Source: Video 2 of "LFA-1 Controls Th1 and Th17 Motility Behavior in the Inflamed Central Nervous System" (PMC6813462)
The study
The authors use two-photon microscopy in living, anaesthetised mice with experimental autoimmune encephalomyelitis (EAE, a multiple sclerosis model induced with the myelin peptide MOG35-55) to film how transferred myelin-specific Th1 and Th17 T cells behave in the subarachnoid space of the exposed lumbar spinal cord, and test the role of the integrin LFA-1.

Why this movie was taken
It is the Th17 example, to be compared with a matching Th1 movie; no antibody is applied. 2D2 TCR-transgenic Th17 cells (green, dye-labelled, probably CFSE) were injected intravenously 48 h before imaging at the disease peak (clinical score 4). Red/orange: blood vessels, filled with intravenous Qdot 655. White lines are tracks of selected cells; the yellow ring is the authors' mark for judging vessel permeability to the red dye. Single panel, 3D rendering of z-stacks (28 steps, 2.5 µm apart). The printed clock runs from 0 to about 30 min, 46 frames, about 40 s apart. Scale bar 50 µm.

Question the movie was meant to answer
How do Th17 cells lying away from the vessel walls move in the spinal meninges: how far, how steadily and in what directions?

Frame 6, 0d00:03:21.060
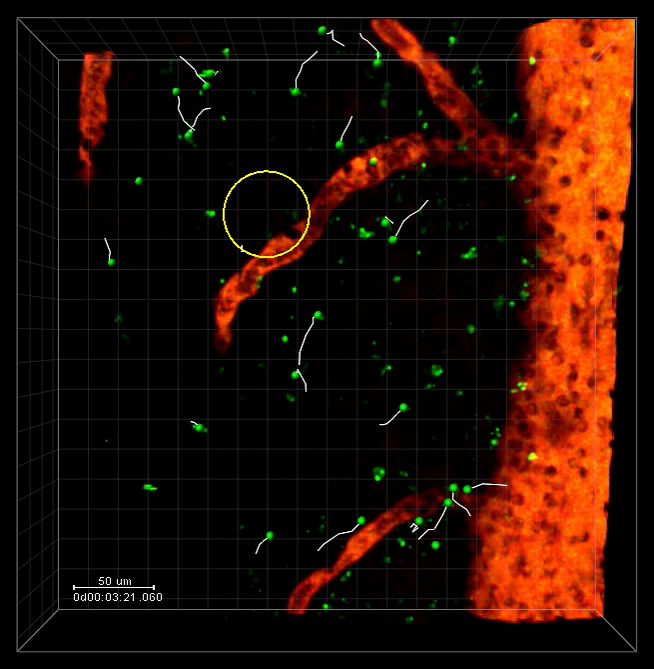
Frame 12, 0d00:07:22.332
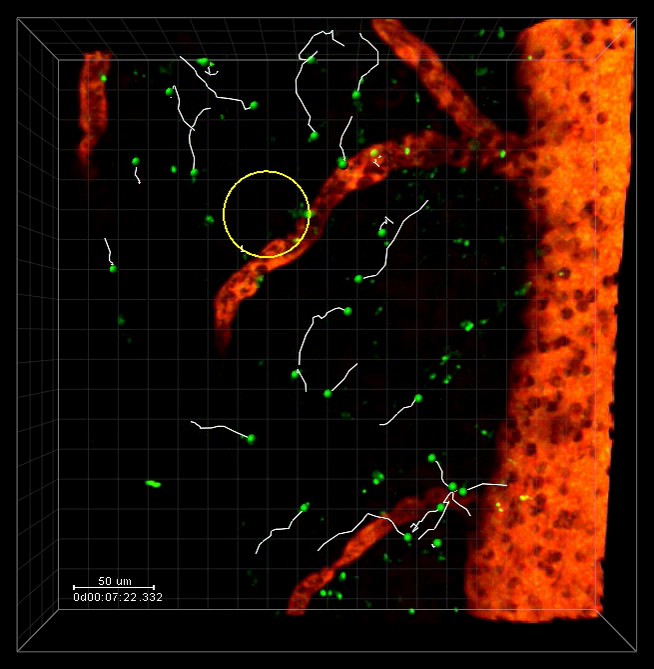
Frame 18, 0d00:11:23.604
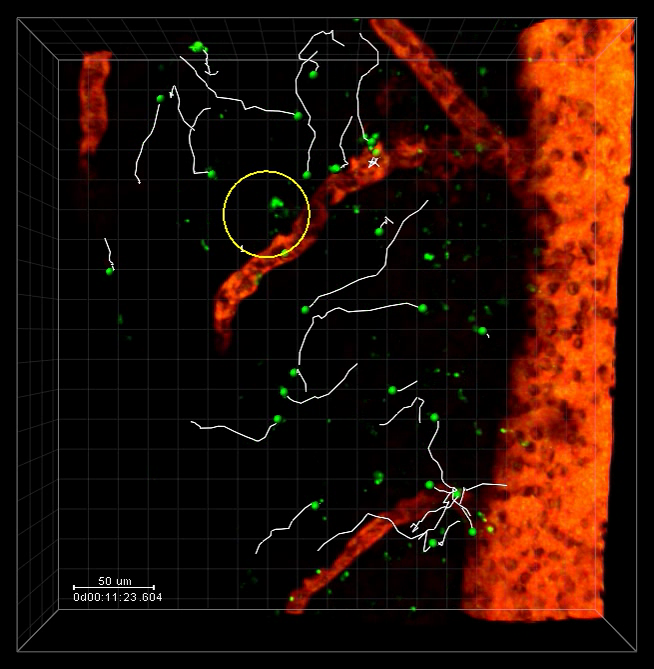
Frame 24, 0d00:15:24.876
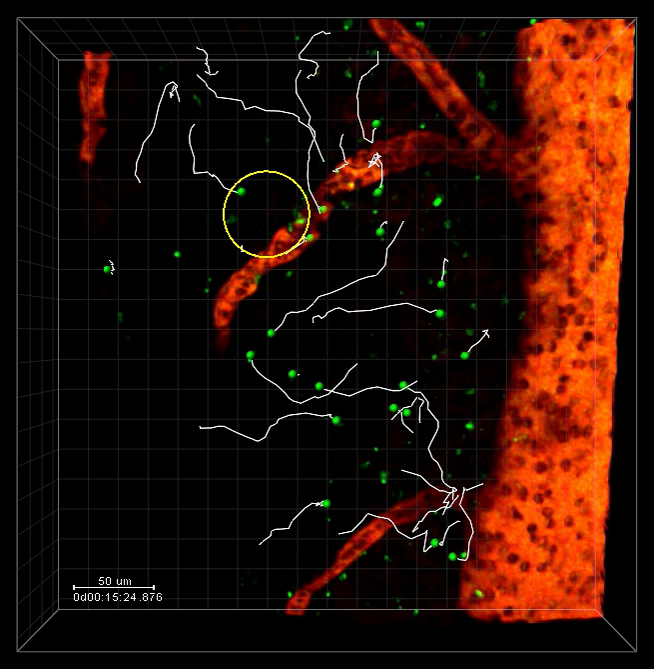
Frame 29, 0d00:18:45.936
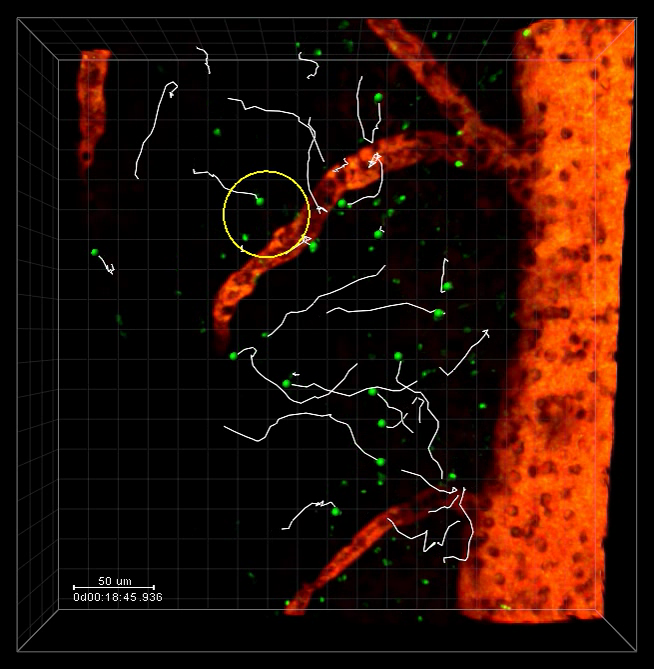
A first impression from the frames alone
Two former arrest sites are each reached later by a different Th17 cell. Frames: the near-immobile cell below the upper venule loses its marker around frame 33. A cell that had run steadily toward the upper venule turns sharply aside by frame 44 and ends within a few micrometres of that spot. At the large vein's flank, another cell reaches almost exactly the former position of the long-arrested cell by frame 45, then moves on by frame 46. The notes describe the second revisit but not the first. Inference: two revisits suggest stops are partly set by fixed places, such as resident antigen-presenting phagocytes or adhesive patches, and not only by a timer inside each cell. Depth is flattened, two cells meeting at the flank may have swapped identity, and cell density is high enough for chance encounters.

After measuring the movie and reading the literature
Reported return to a stop site is mis-tracking
Of two apparent returns of immune cells to an earlier stopping place, one is best explained by a tracking marker jumping from a moving cell onto a faint still speck, and the other is a single pass without a stop that chance can explain.

The claim is that two places where a Th17 cell had stopped were later reached by a different Th17 cell, hinting at fixed stopping places. None of the two events survives as a second stop. Depth, labelled phagocytes and antigen blockade cannot be tested here, so the cause of any stop stays untested.

The movie lays opaque discs over the real cells, so a disc shows only where the tracker put it. The field does not drift.

At the upper site the drawn events are as described: one disc holds for many minutes and vanishes at frame 33, and another track ends within 3 µm at frame 44. The raw signal differs. A faint motionless speck remains beside the old track mark to the end, brighter over time than all 2,273 clean background windows. The arriving cell glows around its disc through frame 43. At frame 44, as the track turns, that glow is gone, and a large bright cell lies on the old heading and moves on at frames 45-46. At frame 43 there was no unmarked bright object within 45 px for it to come from. Losing the glow is not rare alone (6 of 106 comparable steps, and once earlier in this track, regained). Losing it with a large unmarked cell straight ahead happened in 1 of 106, this step. The likeliest reading is that the marker jumped to the speck; tracking was manual. Neither the departure nor the arrival is then shown.

At the large vein's flank the crossing is real in projection. The resident leaves at frame 37, and another cell passes within 1.5 µm at frame 45 without stopping; a raw cell lies about 8 µm on at frame 46.

Such returns are not more common than chance: 6 against 5.6 for all stops, 3 against 2.1 for long ones, 1 against 1.8 with the false link cut. One of six settings reached p 0.047, counting the false link. Planting two visits is detected in 93% of trials. Three other movies show no significant excess, though most lean slightly upward; one is the same field with Th1 cells.

Stopping by tethered T cells is known in EAE, reduced by MHC-II blockade, and the source paper suggests resident contacts. Its opened figures do not plot site reuse. This movie does not show it either. What remains is a caution about one track: a sharp turn onto an old stop site can be a linking error, a known problem.

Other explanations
1) Fixed stop places such as resident phagocytes or adhesive patches. For: both drawn end points lie within 3 µm of an old site, and one of six revisit settings (10 long stops, 3 µm) gave 3 vs 0.8, p 0.047, before removing the site A link. Against: A is a likely slip, B does not stop, the other five settings give p 0.33 or more, no significant excess elsewhere, and Th1 cells in the same field pass Th17 stop sites no more than chance (3 vs 4.7, p 0.88). About 5% for these two events; possible in general.
2) The site A visitor really turned and another cell appeared ahead. For: halos are lost at other steps (6 of 106) and once earlier in this track. Against: a large bright cell must then appear on the old heading with no unmarked source at f43; arrival from another depth cannot be excluded. About 8%.
3) Nature of the speck: dim still Th17 cell, fragment or autofluorescent cell. Undecided; no blue signal above background. Halo loss at f10-11 also allows that the original cell left then, or rounded up.
4) Identity swap at f40-41 near B: possible, but either cell differs from the resident.
5) Different depths at B: not resolvable in this rendering.

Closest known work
Nearest for the result kept: PMC6049032 (opened, leukocyte tracking database): names track switching, jumps and contact with a non-motile object as tracking problems in intravital movies; same kind of error as site A. Left as new: only that one track in this movie probably contains it. Nearest for the biology: PMC6813462 (opened, source): cells anchored around a fixed point, attributed to resident cells; no successive visits. PMC5116921 (opened, review): about 35% of T cells in EAE cord tethered to a fixed point, fewer after MHC-II blockade; short contacts with meningeal phagocytes; passages read do not report reuse of one site. PMC7694901 and PMC10151683 (opened at search words): Th17 motility in EAE; passages found do not treat site reuse. PMC3582147: not in the open collection, seen only as a citation in a check.

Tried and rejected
Depth from spot size: the resident's larger area is inflated by its own raw signal and falls to the visitor's after it leaves. Per-frame speck test weak (75-95th percentile); first pooled test spoilt by tracks and spots in the background (90th percentile); clean background gave 25 vs maximum 17. Step speed does not separate the two site A links. Halo loss alone is not diagnostic (6 of 106). The p 0.047 setting is one of six, counts the false link.

